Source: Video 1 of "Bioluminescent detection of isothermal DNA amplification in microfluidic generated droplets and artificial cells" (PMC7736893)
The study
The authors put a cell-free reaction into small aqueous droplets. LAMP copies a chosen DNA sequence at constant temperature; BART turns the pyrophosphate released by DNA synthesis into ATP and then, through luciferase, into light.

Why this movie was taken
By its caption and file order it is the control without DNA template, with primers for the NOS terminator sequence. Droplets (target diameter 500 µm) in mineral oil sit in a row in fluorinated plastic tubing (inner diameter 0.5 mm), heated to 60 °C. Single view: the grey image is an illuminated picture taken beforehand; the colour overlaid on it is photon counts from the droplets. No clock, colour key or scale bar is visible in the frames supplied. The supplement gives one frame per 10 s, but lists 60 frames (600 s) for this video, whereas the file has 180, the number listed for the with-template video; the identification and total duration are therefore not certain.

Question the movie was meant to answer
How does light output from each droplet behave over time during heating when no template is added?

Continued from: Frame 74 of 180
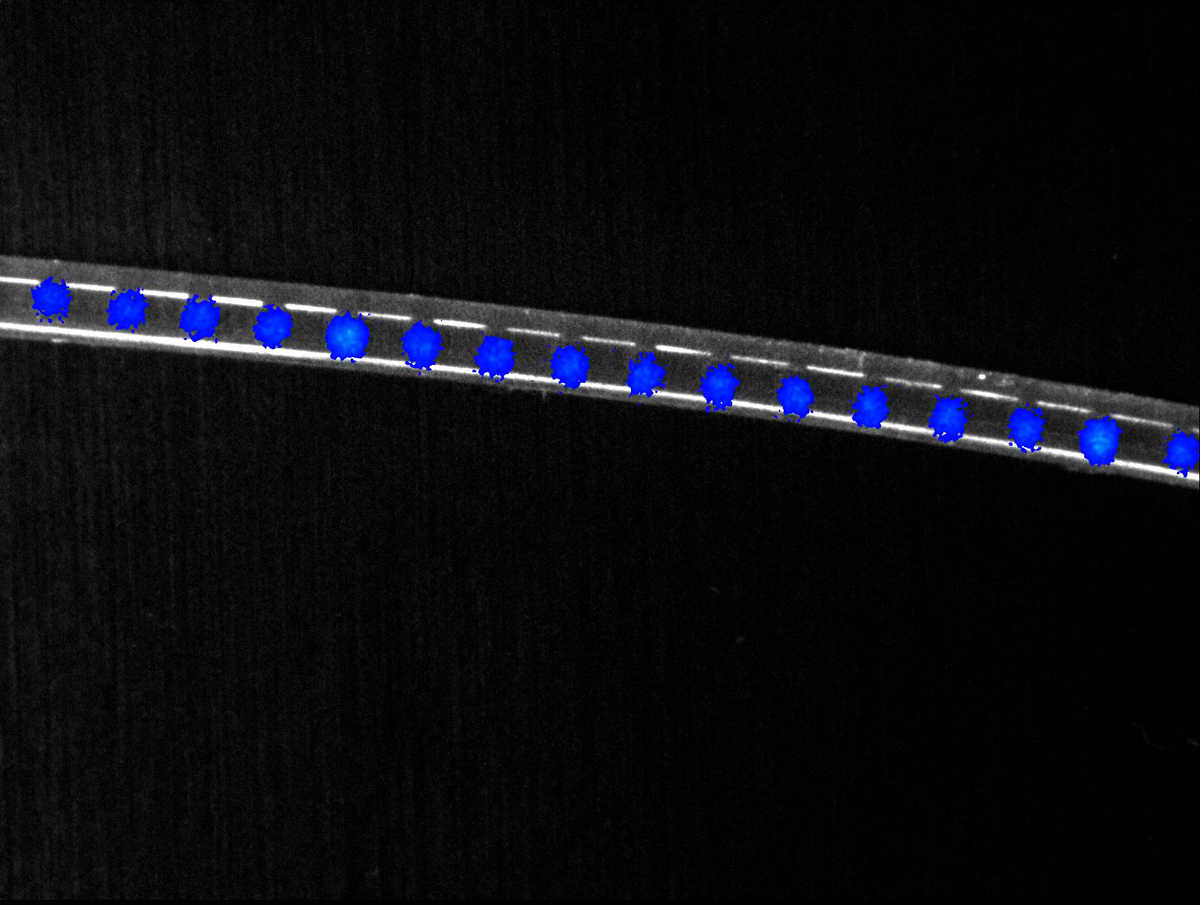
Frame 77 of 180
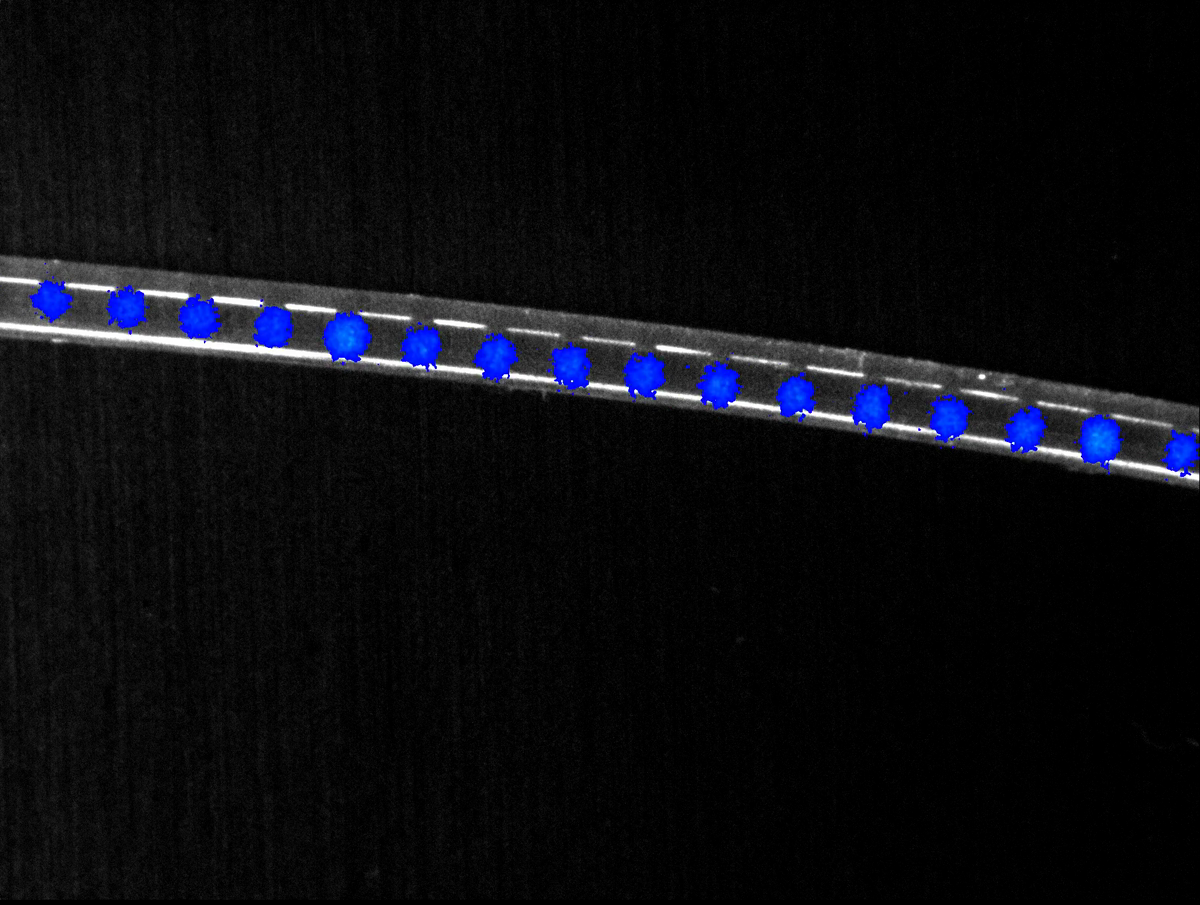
Luciferase stays near its background rate in the 14 ordinary droplets over these three frame steps, nominally 30 s, although nearly all of them brighten slightly together. Independent photon counting would scatter the droplets in different directions, so part of this rise is shared, probably from the camera background or a small change along the heated tubing. Separate amplification events in oil-isolated droplets would not be expected to start in step. The fifth and next-to-last droplets stay the brightest without a clear change in this short interval.

By nominally 12.7 min no droplet has begun a clear BART rise. Any amplification that had started to dominate the ATP supply should soon show as a rise sustained over successive frames in the same droplet, so a slight brightening common to the row is not yet evidence for it.

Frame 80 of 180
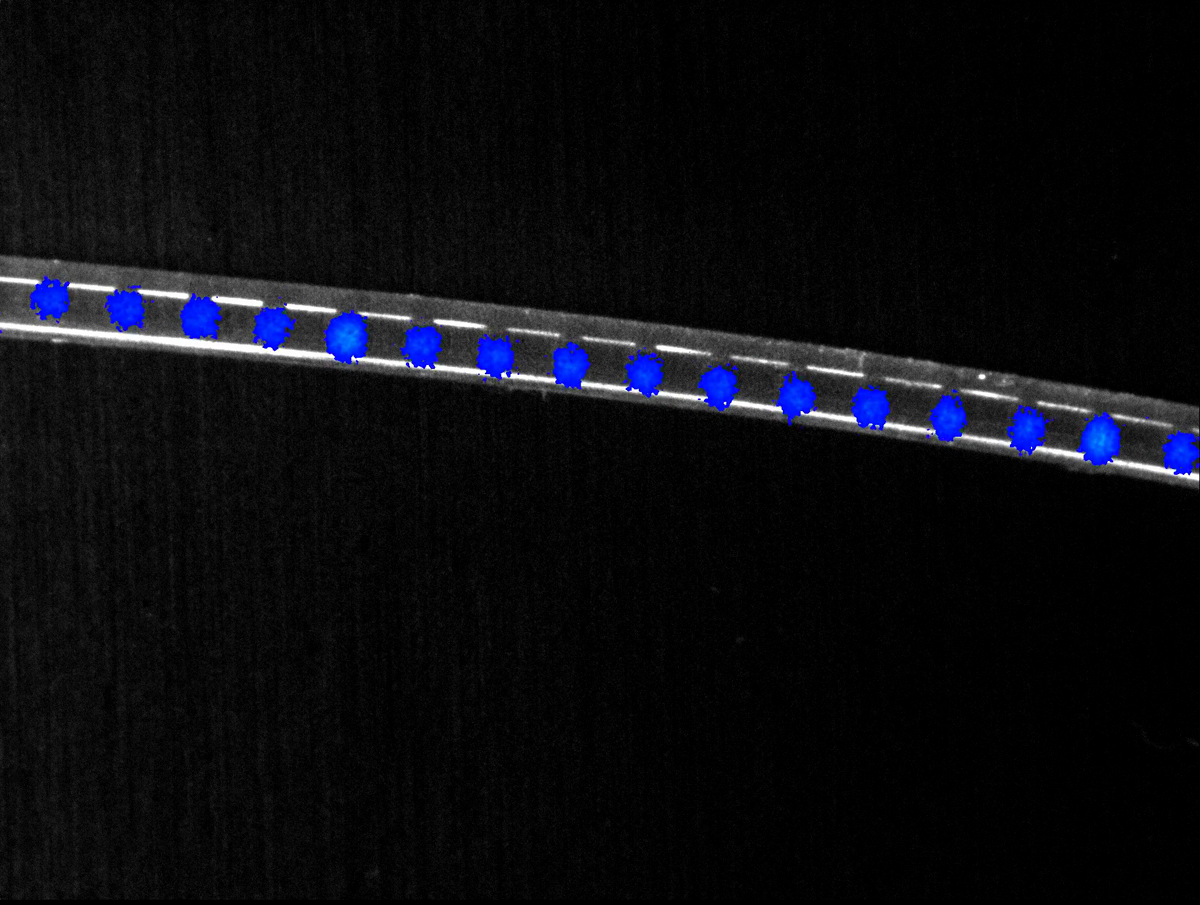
The 14 ordinary droplets lose the slight brightening they had just shown and dim together over these three frame steps, nominally 30 s, back to or a little below their usual glow. Accumulating pyrophosphate should keep raising ATP in the same droplet from frame to frame, so this reversal rules out the start of amplification as the cause of that brightening. The fifth and next-to-last droplets do not visibly share the fall and keep their lead.

Because the two brightest reactions barely change, a proportional drop in luciferase activity or camera sensitivity across the row is unlikely. A small shift in the camera background is more probable, since it would matter most for the dimmest droplets. At nominally 13.2 min the no-template reading still fits, but 30 s without a burst adds little to it.

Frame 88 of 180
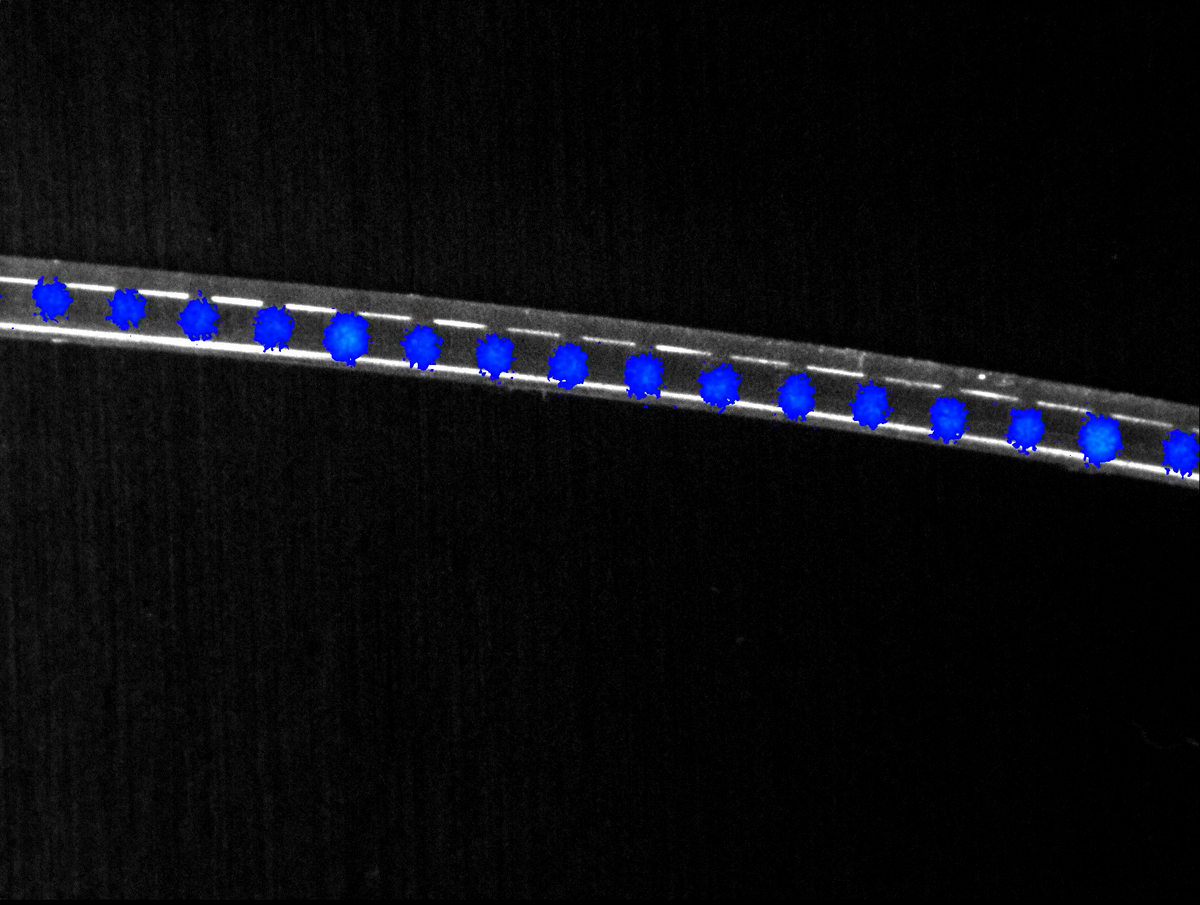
The 14 ordinary droplets recover from their brief shared dip and return to their background glow over these eight frame steps, nominally 80 s. The fifth and next-to-last remain far brighter and edge up more slowly than before: their patches are now about 39% and 31% larger than the average of the rest. No droplet starts a BART rise by nominally 14.5 min.

The long-lived glow also says something about the enzyme. Wild-type firefly luciferase loses half its activity in about 15 min at 37 °C, whereas an engineered heat-stable form lasts many hours at 65 °C (PMC3962189), and LAMP-BART was built with such a form (PMC2994769). If the droplets are at the stated 60 °C, the luciferase here is probably heat-stable too. A working reporter makes the absence of a burst more meaningful: a strong ATP surge should still be seen. Late amplification nevertheless remains possible.

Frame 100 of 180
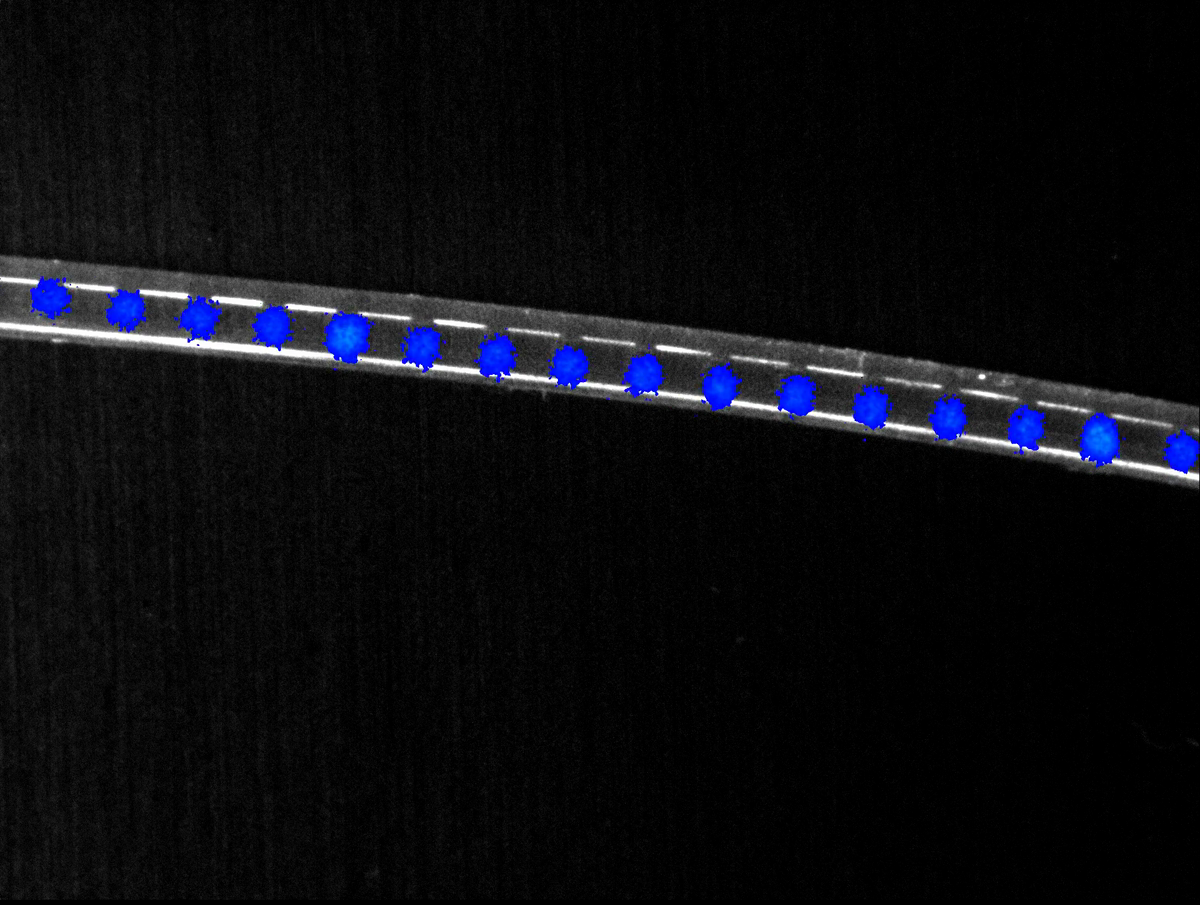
Luciferase stays at background in 14 droplets over these 12 frame steps, nominally 120 s, apart from a slight shared dip in the last two frames. The fifth still gains slowly on them, and the next-to-last holds or slightly extends its lead.

Because oil separates the droplets, each one is also an independent test for false amplification. In LAMP generally, primers can prime one another, or stray template can be carried in, and either would release pyrophosphate. Rapid false amplification would make single droplets flare, and none has by nominally 16.5 min. The gradual rise confined to two separated droplets is a different matter: slow, non-exponential pyrophosphate release is how nonspecific synthesis behaves in BART (PMC2994769). It is therefore a reasonable explanation, although the light cannot distinguish it from slower loss of ATP or luciferase in those two. In the other 14, ATP supply still seems to come from background chemistry rather than DNA synthesis.

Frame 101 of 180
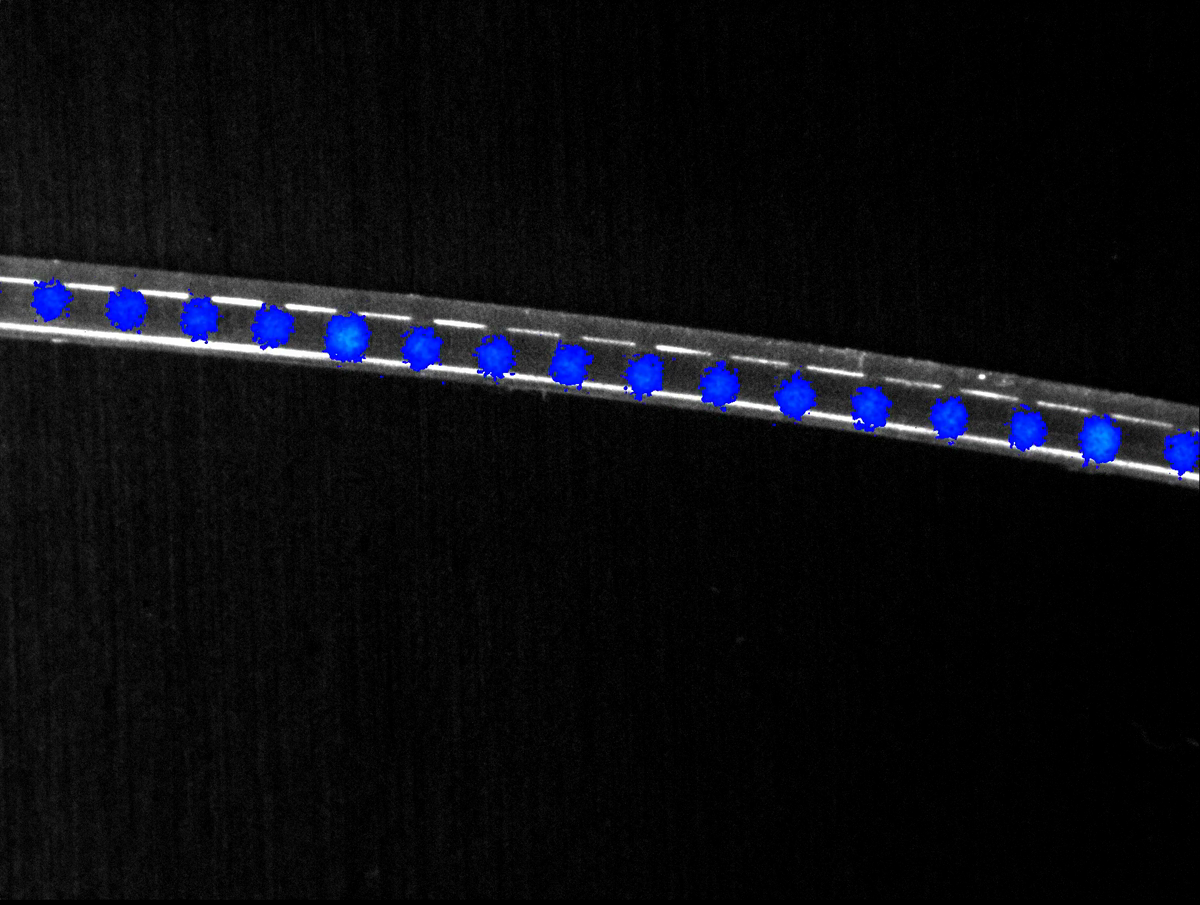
Nearly the whole row brightens slightly over this single frame step, nominally 10 s, as the 14 ordinary droplets rebound from the shared dip just before. The simultaneous change again points to a cause common to the row rather than chemistry starting in one droplet. The fifth and next-to-last remain clearly the brightest.

So brief a step can exclude only an abrupt change: no droplet suddenly loses its light or jumps into a steep BART flare by nominally 16.7 min. The balance between ATP supply and use therefore looks unchanged, and the no-template reading stands where it did, supported but not proven.

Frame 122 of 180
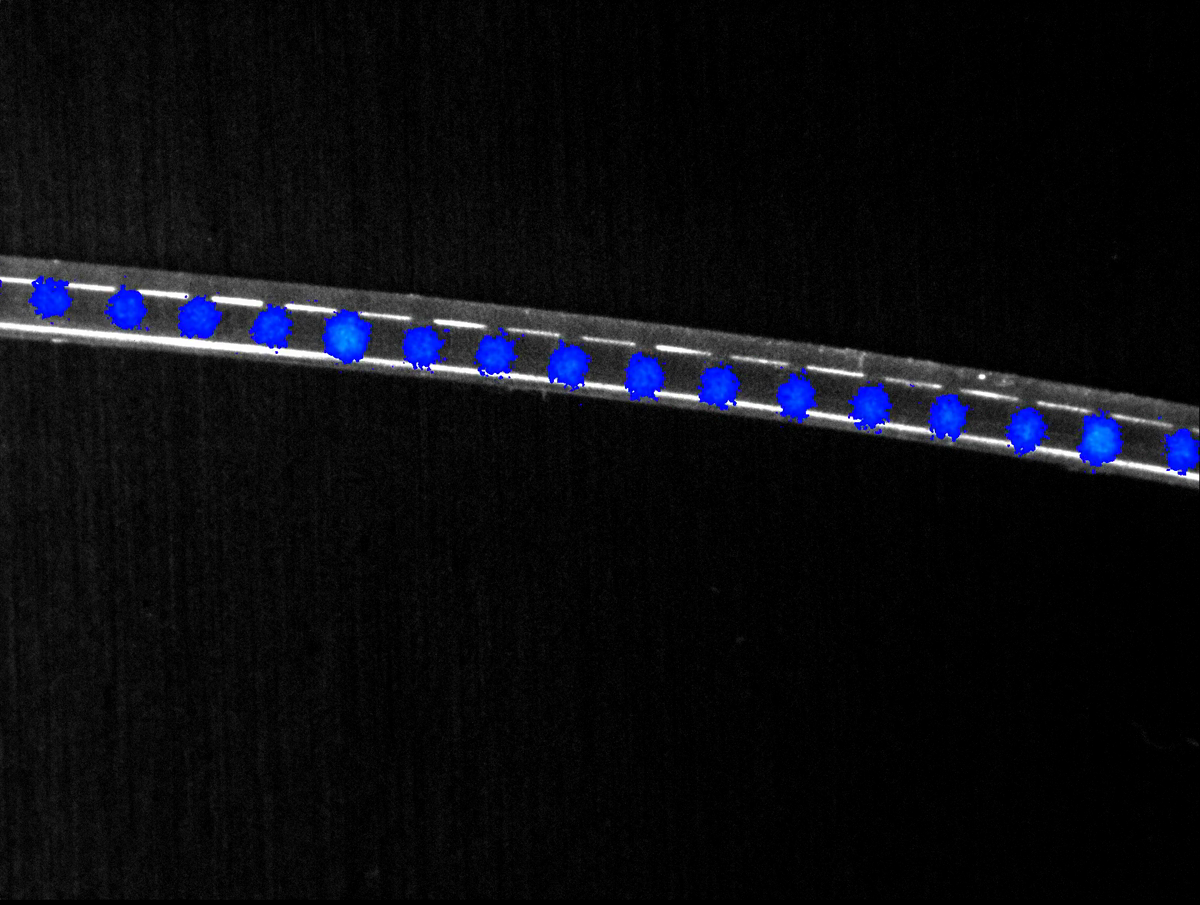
The climb in the fifth and next-to-last droplets is levelling off over these 21 frame steps, nominally 210 s: the fifth still gains a little, and the next-to-last has nearly reached a plateau. The other 14 creep up only slightly and together. Gains that shrink with time, with no fall after them, are unlike a BART burst and fit a slow source approaching balance with ATP use.

This interval is also a strong test for the rest of the row. In LAMP generally, 210 s allows several doublings of product, and in the companion with-template row the whole rise and most of the fall took less time than this, so a burst could not easily have come and gone unseen. By nominally 20.2 min, all 16 droplets remaining without one argues strongly against abundant, efficiently copied template. Few template copies, or polymerase slowed by the mix, could still give a later rise. The 14 steady droplets also show that the background ATP supply is not yet running out.

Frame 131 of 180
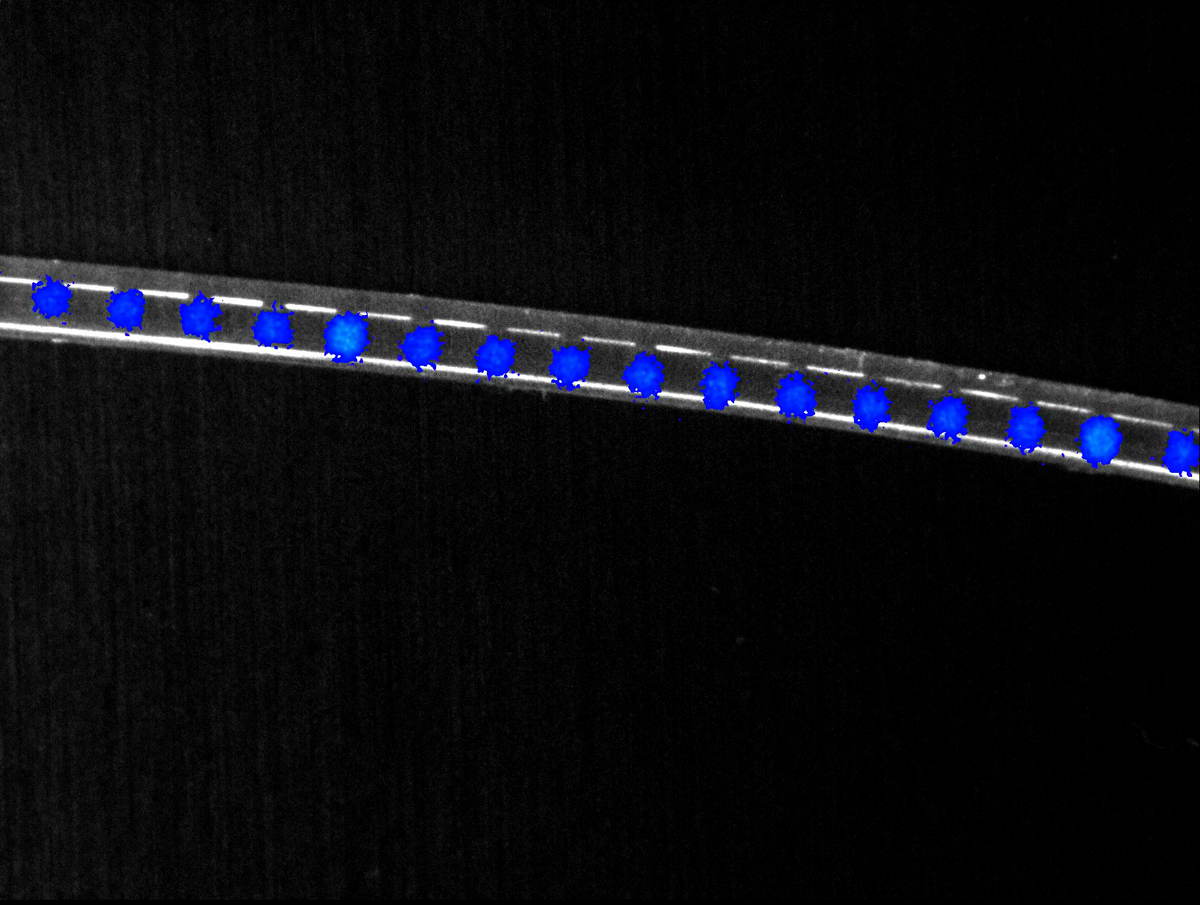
Luciferase keeps its rate in the 14 ordinary droplets over these nine frame steps, nominally 90 s. The fifth droplet is still creeping up, while the next-to-last has stopped gaining at its centre. No droplet begins a BART rise by nominally 21.7 min, which leaves the no-template reading firmer but still open to late amplification.

The immediate neighbours of these two are no brighter than the other droplets, even though the two have been pulling away for most of the recording. This fits the oil holding each reaction's contents in place: ATP and pyrophosphate are highly charged and generally do not dissolve in mineral oil, so whatever raised the light in one droplet did not visibly feed the next. It is not full proof of isolation, because a cause fixed in the droplet, such as better-preserved luciferase, would also leave the neighbours unchanged.

